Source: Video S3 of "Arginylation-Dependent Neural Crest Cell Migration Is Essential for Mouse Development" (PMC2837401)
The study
The authors delete the arginyltransferase gene Ate1, whose enzyme adds arginine to proteins, in the neural crest lineage of mice, and ask whether protein arginylation has a role in cell migration during development. As a culture model they use immortalized mouse embryonic fibroblasts, with or without Ate1.

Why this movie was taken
It is the wild-type (control) recording of a scratch wound assay, made for comparison with Ate1 knockout cells filmed in a separate movie. Cells were grown to a confluent monolayer in a culture dish, part of the monolayer was scraped off, and the cells and the cleared area were filmed. Single panel, greyscale transmitted-light view that looks like phase contrast; no fluorescent marker is described for these cells. Images were taken every 2 min in assays lasting 10–15 h; the caption gives about 12 h for this movie (379 frames). No clock or scale bar is visible in the frames supplied.

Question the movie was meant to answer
How do wild-type fibroblasts at and behind the edge of a scraped monolayer behave over the hours after wounding, and what happens to the cleared area?

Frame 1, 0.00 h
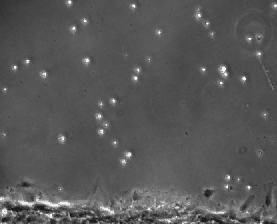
Mouse embryonic fibroblasts normally anchor to the dish through integrin adhesions and stay fairly still when packed together. Scraping gives the cells at the margin a free side. From other work, damage signals and the loss of neighbours then activate Rac and Arp2/3-driven actin assembly on that side, so the cell pushes out a flat lamellipodium, grips the substrate and pulls its body forward with myosin. Fibroblasts hold each other more weakly than epithelial cells, so they may advance as loose individuals rather than as a sheet. This wild-type recording sets the baseline for how well cells with arginylation intact do this; Ate1 modifies many proteins, β-actin among them.

At the start, the wound is almost bare of spread cells. The surviving monolayer is a dense, thick band along one side, and its strongly refractile rim suggests cells heaped up or retracted by the scrape. The margin is not wholly passive: thin, low-contrast cell areas already extend past the rim, and a few flattened or elongated cells lie just ahead of it, either early protrusions or cells that survived the scrape. The round, bright bodies scattered over the clearing are probably dislodged or dying cells and fragments; whether any can re-attach is unknown. One frame cannot show movement.

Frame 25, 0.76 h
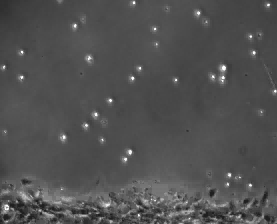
The wound margin is relaxing and starting to spread, with little net advance so far. The bright rim breaks up gradually, first thinning by about 0.25 h and then splitting into separate patches, while textured cell bodies and flat areas appear where it was. Cells that were heaped or retracted are probably flattening as they rebuild adhesions and extend actin-driven protrusions into the free space; some late recoil or unfolding of the scraped edge could also contribute. The front moves out slightly and unevenly, cell by cell rather than as a smooth sheet, and part of that shift matches a small drift of the whole field. The dark cells just ahead of the margin hardly travel, so they have not yet become migrating leaders.

In the clearing, several round bodies glide sideways while others stay put, and none spreads. The gliders are probably loose cells or fragments carried by the medium, since they never flatten or form protrusions. They add nothing to closure yet.

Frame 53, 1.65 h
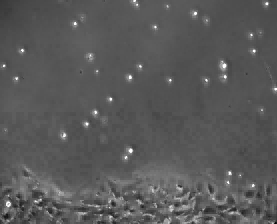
The margin has moved from relaxing to migrating. The heaped cells continue to flatten, so the compact band opens into separate, spread cell bodies, many now elongated and some pointing into the wound. Low-contrast cell area reaches further into the clearing, beyond the small field drift. These flat areas are probably lamellipodia, with actin assembly pushing the membrane out while new adhesions hold it, though individual ruffles cannot be resolved.

One dark cell ahead of the margin, which I earlier said was not a leader, now advances, faster after about 1.05 h, and narrows as a pale sloping border forms alongside it. It may be leading neighbours or simply moving with the spreading edge. A similar cell further along elongates but barely travels, so the response is uneven, consistent with loosely coupled fibroblasts.

The clearing remains open. One small body glides on steadily, but no round body spreads, so the visible advance still comes from the monolayer.

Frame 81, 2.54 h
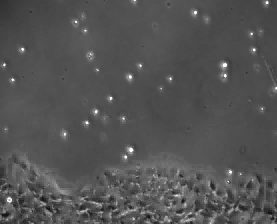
The monolayer is now closing the wound by active migration, with both protruding edge and cell bodies moving forward. In the central bulge and the raised sector to one side, textured cell bodies fill ground that was a smooth pale fringe at 1.65 h, while the fringe re-forms about as far ahead. That fits lamellipodia extending and adhering while myosin contraction draws the bodies after them, though part of the fringe could be a phase halo. Advance is gradual and far exceeds the small field drift.

Progress is uneven: the recess between these sectors hardly moves, so the front becomes more lobed. Looser packing or weaker polarisation there is possible. Behind the central front, elongated, tightly layered cells give way to a more open mosaic, suggesting that spreading also supplies area.

Several bright bodies glide across the clearing in the same direction without spreading, strengthening the view that medium flow carries them.

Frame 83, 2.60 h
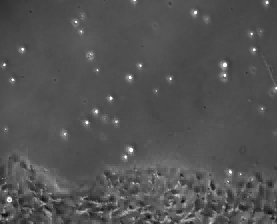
The monolayer does not measurably advance in these four minutes. The central bulge, the recess beside it and the raised sector keep their outlines, and the pale fringe stays about as far ahead of the cell bodies. This does not mean migration has stopped. Fibroblasts typically crawl at well under a micrometre or so per minute, because each step needs new adhesions, contraction and release at the rear, so a few minutes' progress would be hard to see at this magnification. Small texture changes among the packed cells are too slight to read as ruffling or shape change.

The loose bodies show a different timescale. Several shift the same way by clearly unequal amounts, while many neighbours stay fixed, which supports transport by medium flow, probably with the faster ones higher above the dish. A large blurred shape crosses the clearing at 2.57 h and is gone by 2.60 h, too fast for cell spreading and probably floating material out of focus; it leaves the margin visibly undisturbed.

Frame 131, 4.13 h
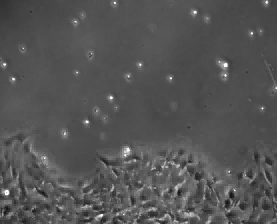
The fibroblasts are sustaining directed migration, and all three forward sectors now extend further into the wound. Cell bodies keep occupying ground that had been pale fringe, consistent with repeated protrusion, adhesion and contraction. A round body resting within the side sector is carried the same way, but only about a third as far as the front. If it reports the cells beneath it, rows behind the margin also move while the layer stretches and loosens.

At the corner of the central bulge, a long, slender outline develops from about 3.4 h, pointing obliquely into the wound. It contains two dark bodies end to end, so it may be one cell extending from an anchored rear or two cells lined up in single file. The recess floor, nearly stalled earlier, now creeps forward but still lags.

The front approaches a long-stationary pair of round bodies. The smaller one slips toward the oncoming cells by about 3.0 h, returns beside its partner by about 3.3 h, and the two are pressed together by 4.13 h. It is therefore loosely held; being pulled and released by a thin protrusion, or simply jostled, are both possible before the final push. Two gliders slow and stop, one at the margin and one in open clearing, suggesting weak sticking rather than flow alone. Neither spreads.

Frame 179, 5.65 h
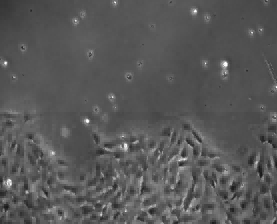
The wild-type fibroblasts keep closing the wound, and the leading group in the central bulge is now organising its polarity. Its rounded front becomes a pointed tip, gradually from about 4.6 h: stubby cells there become slender, and by 5.65 h those on the two flanks slant toward the tip. Probably shared contact guidance and crowding align neighbours, while the cells with most free edge protrude hardest. No single cell clearly pulls the rest.

All three forward sectors advance well beyond the field drift. The recesses between them fill too, and the floor of the deeper one rises appreciably, so its earlier lag was not a lasting block. The round body riding within the side sector again moves about half as far as the front, while cells behind the central tip form a more open mosaic; both fit a layer that spreads as it migrates.

At the central margin, the pressed pair separates: the smaller body travels with the edge, but the larger barely moves and cells pass it. Simple pushing, suggested earlier, is therefore incomplete.

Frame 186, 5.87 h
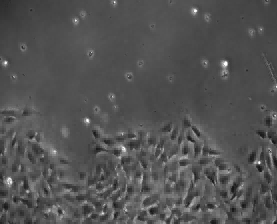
The fibroblasts keep advancing by small steps, and the central group holds the polarity it had at 5.65 h. Its tip cell reaches slightly forward while flanking cells still slant toward it, probably protruding with its rear still attached. Leading cells in both side sectors also gain a little ground beyond the field drift, although coarse image refresh makes the exact steps unreliable. The round body riding on one side sector shifts less than the cells at its front, again consistent with a spreading layer.

In the opposite side sector, the bright flank of a long cell condenses to a compact spot between 5.71 and 5.78 h and stays so. That flank was already bright beforehand and the image is coarse there, so this does not establish retraction or rounding for division, and no daughters appear.

At the central margin, the larger round body slips slightly rearward while neighbouring cells do not, strengthening the view that it is loosely held rather than pushed by the edge.

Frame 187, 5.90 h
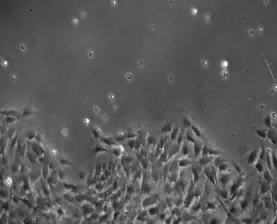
The fibroblasts do not measurably advance in these two minutes, as expected for cells crawling by slow cycles of adhesion and contraction. The abrupt sharpening within the monolayer is an image refresh, not a burst of ruffling or new cell contacts.

The refreshed view does clarify how the layer is organised. In the central group, elongated cells point toward the wound for several rows behind the tip, so polarity is not limited to free-edge cells; neighbours probably guide one another by contact. Toward the deeper recess, small cells remain tightly packed. A faint line ahead of the tip cell may be the margin of a thin lamellipodium, but its growth cannot be timed here.

The cell in the side sector that carried a bright spot is now clearly a long spindle with an even bright flank. A cell could not re-extend that far in two minutes, so the compact spot was an effect of the coarse image, and the cell kept its elongated, polarised form throughout.

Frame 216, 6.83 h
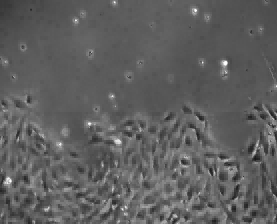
The wild-type fibroblasts keep migrating, and the central tip cell appears to complete a crawling step. It stays slender until about 6.2 h, then shortens, and by 6.83 h its compact body lies near where the faint line was at 5.90 h. That supports reading the line as its leading protrusion, with contraction later drawing the body forward. The cell now lies obliquely beside a neighbour that advanced equally, so the tip is blunter and its slender leader form was temporary. Cells behind it still point toward the wound at 6.67 h; their later blurring is compression.

Both side sectors also advance well beyond drift, and one fans toward the central group, narrowing the recess between them. In the other recess, a margin cell and a round body move obliquely inward.

A bright-rimmed cell several rows behind the tip barely moves, so the gap between them widens. This again fits a layer that stretches as its front migrates, with cells further back advancing less.

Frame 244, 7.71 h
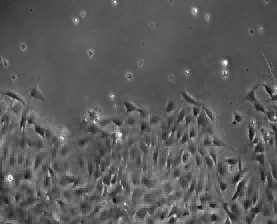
The fibroblasts are now migrating more as individuals, with several front cells re-polarising into long or angular forms. At the central tip, compact cells become slender from about 7.27 h and point obliquely into the wound, so a new protrusive phase probably follows the contraction seen by 6.83 h. Beside them, a cell rises from the margin and becomes triangular. In one side sector, a spindle and a triangular cell move ahead of the rows behind. In the other, a compact cell separates sideways into the recess by 7.56 h, fitting weak cell–cell attachment. Loose bodies show almost no drift, so these advances are real.

In the other recess, a cell moves obliquely toward the central group and briefly elongates, probably gripping at its front before its rear releases.

At the central margin, bright bodies and a cell become a lobed cluster by 7.71 h, perhaps blebbing or gathered debris. One resting body glides after about 7.11 h and then stops, again suggesting intermittent sticking.

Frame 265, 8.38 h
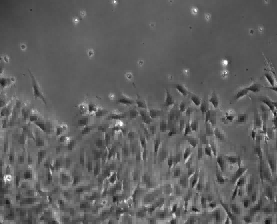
The fibroblasts now close the recess beside the central group largely from its sides, with cells crawling across the open ground while those on its floor hardly move. A dark cell leaves the side sector at about 7.8 h, becomes triangular in the gap by 8.06 h, then stops beside the separated cell already there. A round body travels with it and ends up against that cell, so it was probably stuck to the migrating cell. At the recess mouth, two arched cells re-form into a slender pair pointing toward the central group. Free space, rather than the original wound direction alone, probably steers protrusion.

In the central group, the oblique leader shortens and parts from the cell behind it, probably by rear release; others nearby grow pointed fronts. Across the other recess, the triangular cell stretches into a spindle with a long, thin leading process, but its body gains little, so protrusion is not yet matched by movement of the cell body.

The lobed cluster at the central margin resolves into a dark cell beside a round body, favouring gathered bodies over blebbing.

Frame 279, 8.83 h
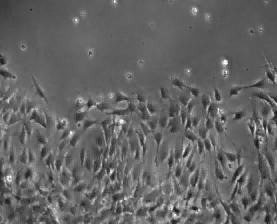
The fibroblasts advance as a loose, uneven front, now rearranging contacts as well as crawling. Leaders in the central group gain clear ground while stationary bodies in the wound stay fixed, so this is real migration.

In the recess, the two neighbours separate: the cell carrying the bright round body shifts toward the central group and joins its flank from about 8.6 h, while the other stretches after it with a thin process. At the recess mouth, the slender pair also pulls apart but stays joined by a fine strand, probably a stretched contact or trailing tail.

Across the other recess, the spindle's long process shortens while its body gains little. The extension has not been followed by translocation so far; its front probably adhered weakly and retracted. Cells beyond it do advance.

Rows behind the front remain aligned toward the wound at 8.83 h, though their sudden clarity is image refresh.

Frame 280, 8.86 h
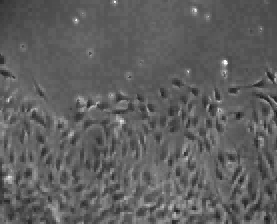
The fibroblasts make no measurable advance in these two minutes, as expected for slow cycles of adhesion, contraction and rear release. The central leaders, the spindle across the other recess and the rows behind keep their positions relative to the stationary bodies in the wound. Packed cells lose their outlines all at once, which is coarser image compression rather than rounding or loss of alignment.

At the recess mouth, the fine strand still joins the separating pair, so it outlasts the image change and is a real cellular link. The cell on the central-group side looks more compact and perhaps slightly further from its partner, but the shift is too small to call retraction.

Two thin structures need caution. The bridge between the two central leaders, clear at 8.83 h, now fades; this does not show a broken contact. The fine beaded line projecting into the wound beyond the side-sector tip cell fades too, but it is not a cell process: it has lain at that place on the dish since the first frame, before any cell reached it. The tip cell lies along it, so this mark or residue may be guiding the cell's direction, though that is a guess.

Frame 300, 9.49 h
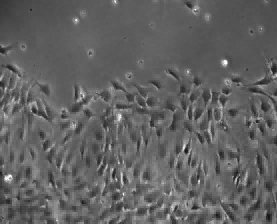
The fibroblasts are advancing along the whole front, and the far side may now be contributing: an elongated dark cell enters the clearing from the side opposite the monolayer between about 9.1 and 9.2 h, then reaches a stationary bright body. Its tapered shape and slow progress suggest crawling rather than drift, probably from the opposite margin, which lies out of view.

Leaders in the central group and both side sectors gain ground against fixed bodies, and the floor of the deeper recess moves forward too. The spindle there broadens into a stout, triangular cell, probably by withdrawing its process and spreading again. At the central margin, a cell becomes upright by about 9.3 h, pointing into the wound.

As cells approach the paired bright bodies, one slides rearward toward them while its partner stays put. A protrusion may have caught it and pulled it by rearward actin flow or contraction. The side-sector tip cell is still moving along the fixed beaded line on the dish, and no separate fine processes can be made out on it.

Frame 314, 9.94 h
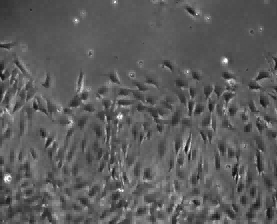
The fibroblasts keep closing the wound through individual crawling, and rear release is visible in progress. In the side sector beyond the central leaders, a curved cell keeps a long trailing process until about 9.84 h; by 9.87 h the process has parted, and the cell is compact by 9.94 h. The far piece of the process stays behind among the cells of the sector, so the link broke rather than being wholly drawn in; it could be a torn tail or part of a second cell that was joined end to end. An abrupt break after slow stretching fits tension built up by myosin as the cell pulls forward.

At the deeper recess, the stout cell narrows, turns upright and stands alone in open ground, having moved its body clearly forward, so its spreading did precede translocation. The upright cell across from it lengthens into a spindle pointing into the wound, while the recess floor barely moves. Central leaders gain ground against fixed bodies.

The opposite-side cell is now fully in view as a spindle and advances at about the pace of the near-side front, strengthening the case for crawling. The bright body at its front, stationary for hours before, now moves with it, so probably adheres to it. Beside the paired bodies, a cell shifts around one, treating it as an obstacle rather than a barrier.

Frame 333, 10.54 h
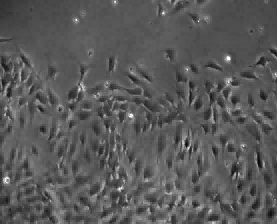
The clearing is now narrowing from both sides. From about 10.2 h, several angular and elongated cells enter behind the opposite-side spindle, confirming that it was ahead of a second migrating margin rather than a stray. It keeps crawling at about the same speed as the near-side front, with its bright body still attached.

On the near side, wild-type cells keep detaching and re-polarising. A triangular cell in the central group keeps a trailing process to about 10.2 h, then becomes compact by 10.35 h and stands alone ahead of the margin, consistent with rear release. The spindle beside the deeper recess broadens at its front but keeps a thin tail to the cells behind, so its rear is probably still anchored. The recess floor hardly moves.

Behind the front, cells diverge: one group slants obliquely toward the recess, another points straight into the wound, and a smooth area opens between them. That region could be bare dish or thin lamellae. Without strong cell–cell adhesion, competing directions of crawling probably pull the layer apart, so closure here includes transient internal loosening.

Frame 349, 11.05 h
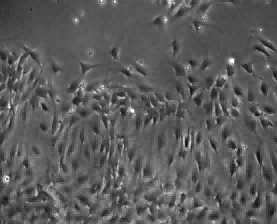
The two fibroblast margins are close to meeting. The near-side leader opposite the second margin lengthens and points straight at it by 11.05 h. The opposite-side cells advance too: one turns sideways while carrying its adherent bright body, and another spreads into a triangle. They have not touched, so contact inhibition is not yet being tested.

The spindle beside the deeper recess becomes triangular at about 10.6–10.7 h and later sends a long process sideways toward the central group. Its tail thins but still joins it to the cells behind at 11.05 h, so it re-polarises toward open space while its rear remains anchored, and its body gains little ground. The lone cell ahead of the central group, which has no such tether to the margin, moves clearly forward over the same time. The contrast fits an attached rear holding a cell back.

In the side sector beyond, the arched cell draws in to a compact form, a neighbour crawls from a bright cluster to a bright round body, and two frontal cells stretch into parallel spindles. The body slips slightly toward the cell before contact, perhaps pulled by a thin, unseen protrusion. Leaders therefore keep outpacing the rows behind.

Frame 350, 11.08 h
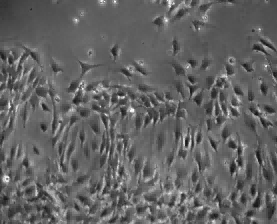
The fibroblasts make no measurable advance in these two minutes: the near-side leader, the lone cell ahead of the central group and the opposite-side cells hold their places, so the margins still have not met. Fine detail sharpens everywhere at once, which is image refresh rather than new protrusion, but it shows how the cells are anchored.

The three-pointed cell beside the deeper recess is held at both ends: its long process toward the central group is a real extension, and a thin tail still runs back to the cells behind. In the side sector, the beaded strand between one of the parallel spindles and a cell behind lies exactly along the fixed line that has marked the dish since the start, so it is not evidence of a retraction fibre, although a cell tail could lie over it. Behind the front, slender cells curve around smoother areas that contain faint, flat cells, so these are at least partly covered by spread cells rather than simply bare dish.

One bright round body in that sector now looks ring-like; a change in height or focus is possible, but refresh alone could explain it.

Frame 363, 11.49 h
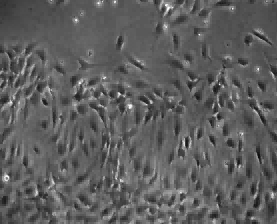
The two fibroblast margins now interleave without visible contact. The opposite-side cell carrying the bright body turns from sideways to pointing into the wound and advances, its body moving with it, while the near-side leader gains a little ground. Their ends reach about the same depth, but side by side with open dish between them. A second near-side cell, compact at 11.08 h, stretches into a spindle toward the advancing triangular cell opposite.

Rear release continues. The three-pointed cell loses its tail to the cells behind at about 11.2–11.3 h, and its body, nearly still while tethered, then begins to move forward. It keeps the long sideways process toward the central group. The lone cell ahead of that group sheds its own short tail by about 11.43 h and moves forward as a short spindle. In the side sector, one parallel spindle becomes compact and parts from its partner. Myosin-driven retraction probably drives this shortening; rounding for division is possible for that cell, but no daughters appear.

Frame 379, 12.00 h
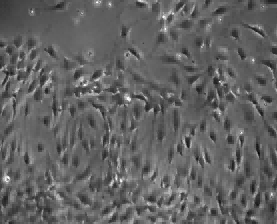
The two fibroblast fronts now come together in the side sector beyond the central group, so the clearing there is reduced to gaps between cells, while the recess stays open. The near-side leader and the cell facing it end up side by side. The second near-side spindle likewise closes on the advancing triangular cell opposite. Contact is likely but not resolved, and neither pair visibly recoils or turns, so contact inhibition remains untested.

At the deeper recess, the cell that had stood alone in the open ground crawls mostly sideways until it lies beside the three-pointed cell, while another leaves the flanking sector and points obliquely into open ground. The three-pointed cell turns flatter and fainter, and its sideways process is hard to trace after about 11.9 h. Freed from its tail, its body now advances about as fast as the margin, but into the wound and away from that process. The process therefore did not set the direction of travel, whereas losing the rear attachment was followed by movement.

The lone cell ahead of the central group keeps advancing. The compact cell in the side sector also travels on as a single cell, favouring retraction before a new crawling step over division.

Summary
Wild-type fibroblasts close the wound by crawling as a loosely coupled population. Scraping gives margin cells a free side; from other work, Rac- and Arp2/3-driven protrusion, integrin adhesion and myosin contraction then move them. Here, the heaped margin first relaxes and flattens with little advance (0–0.8 h), then the central front moves steadily from about 0.8–1 h, at roughly one cell length per hour, with no obvious slowing. By 4.13 h the front is lobed, with leading sectors and lagging recesses, and the layer behind loosens. From about 5 to 6 h, cells several rows deep point toward the wound. By 7.71 h, front cells increasingly act as individuals: they stretch, shed trailing processes, shorten and re-polarise, and some crawl sideways into a recess. Cells from an opposite margin appear at about 9.1–9.2 h, more follow from 10.2 h, and the first of them crawls at about the near-side pace. By 12.00 h the fronts come together in one side sector, while the recess and clearing beyond it remain partly open. Molecular steps are inferred, since nothing is labelled.

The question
The movie answers this clearly for behaviour and partly for closure. Cells at the edge spread, polarise and migrate persistently into the cleared area, and many detach as individuals. Cells behind align toward the wound and advance less, so the layer stretches and opens. The 0.00, 4.13, 7.71 and 9.94 h frames show the sustained advance against stationary bodies; 12.00 h shows the clearing largely filled but not fully closed. Contact between the fronts is likely but unresolved, and no division was identified, though proliferation cannot be excluded. Without a scale bar, absolute speed is unavailable. This control alone cannot show what Ate1 contributes. In the companion knockout recording of the same length, the margin advances only about a fifth as far in image pixels by the same frame, with a few cells leaving it; that is one recording of each, and equal magnification is assumed.

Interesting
1. Rows far behind the front nearly stop advancing while the front continues. A round body resting on the side sector moves forward until about 7.71 h, then hardly moves to 12.00 h, and image motion falls with depth across the whole layer: late in the movie the deepest rows move at only about a tenth of the speed of the front. Recruitment may have a limited depth. Fairly confident of the gradient, unsure of its cause; speed could be limited by crowding or by weak coupling. Test by tracking labelled nuclei by row.

2. Extension and body movement are separable. Some long processes retract or fade without translocation, whereas shedding a tail is often followed by advance. The three-pointed cell is the clearest case: almost still while tethered, it starts moving when its tail goes at about 11.2–11.3 h, and travels away from its own long process. Rear release may limit speed. Fairly sure of the shapes and order, unsure of the cause. Test with paxillin and F-actin imaging during mild myosin inhibition, in both genotypes.

3. Margin cells carry bright bodies, and some bodies slip toward approaching cells. One body lies still in the clearing until about 9 h, then moves with an opposite-side cell to the end; another slips toward the margin at about 3.0 h and returns by 3.3 h. Thin protrusions may catch and pull them by actin flow or contraction. The carrying is convincing; the pulling is tentative, since loose bodies could also be jostled. Test with coated beads, high-resolution membrane imaging and actin or myosin inhibitors, and stain the bodies for viability.

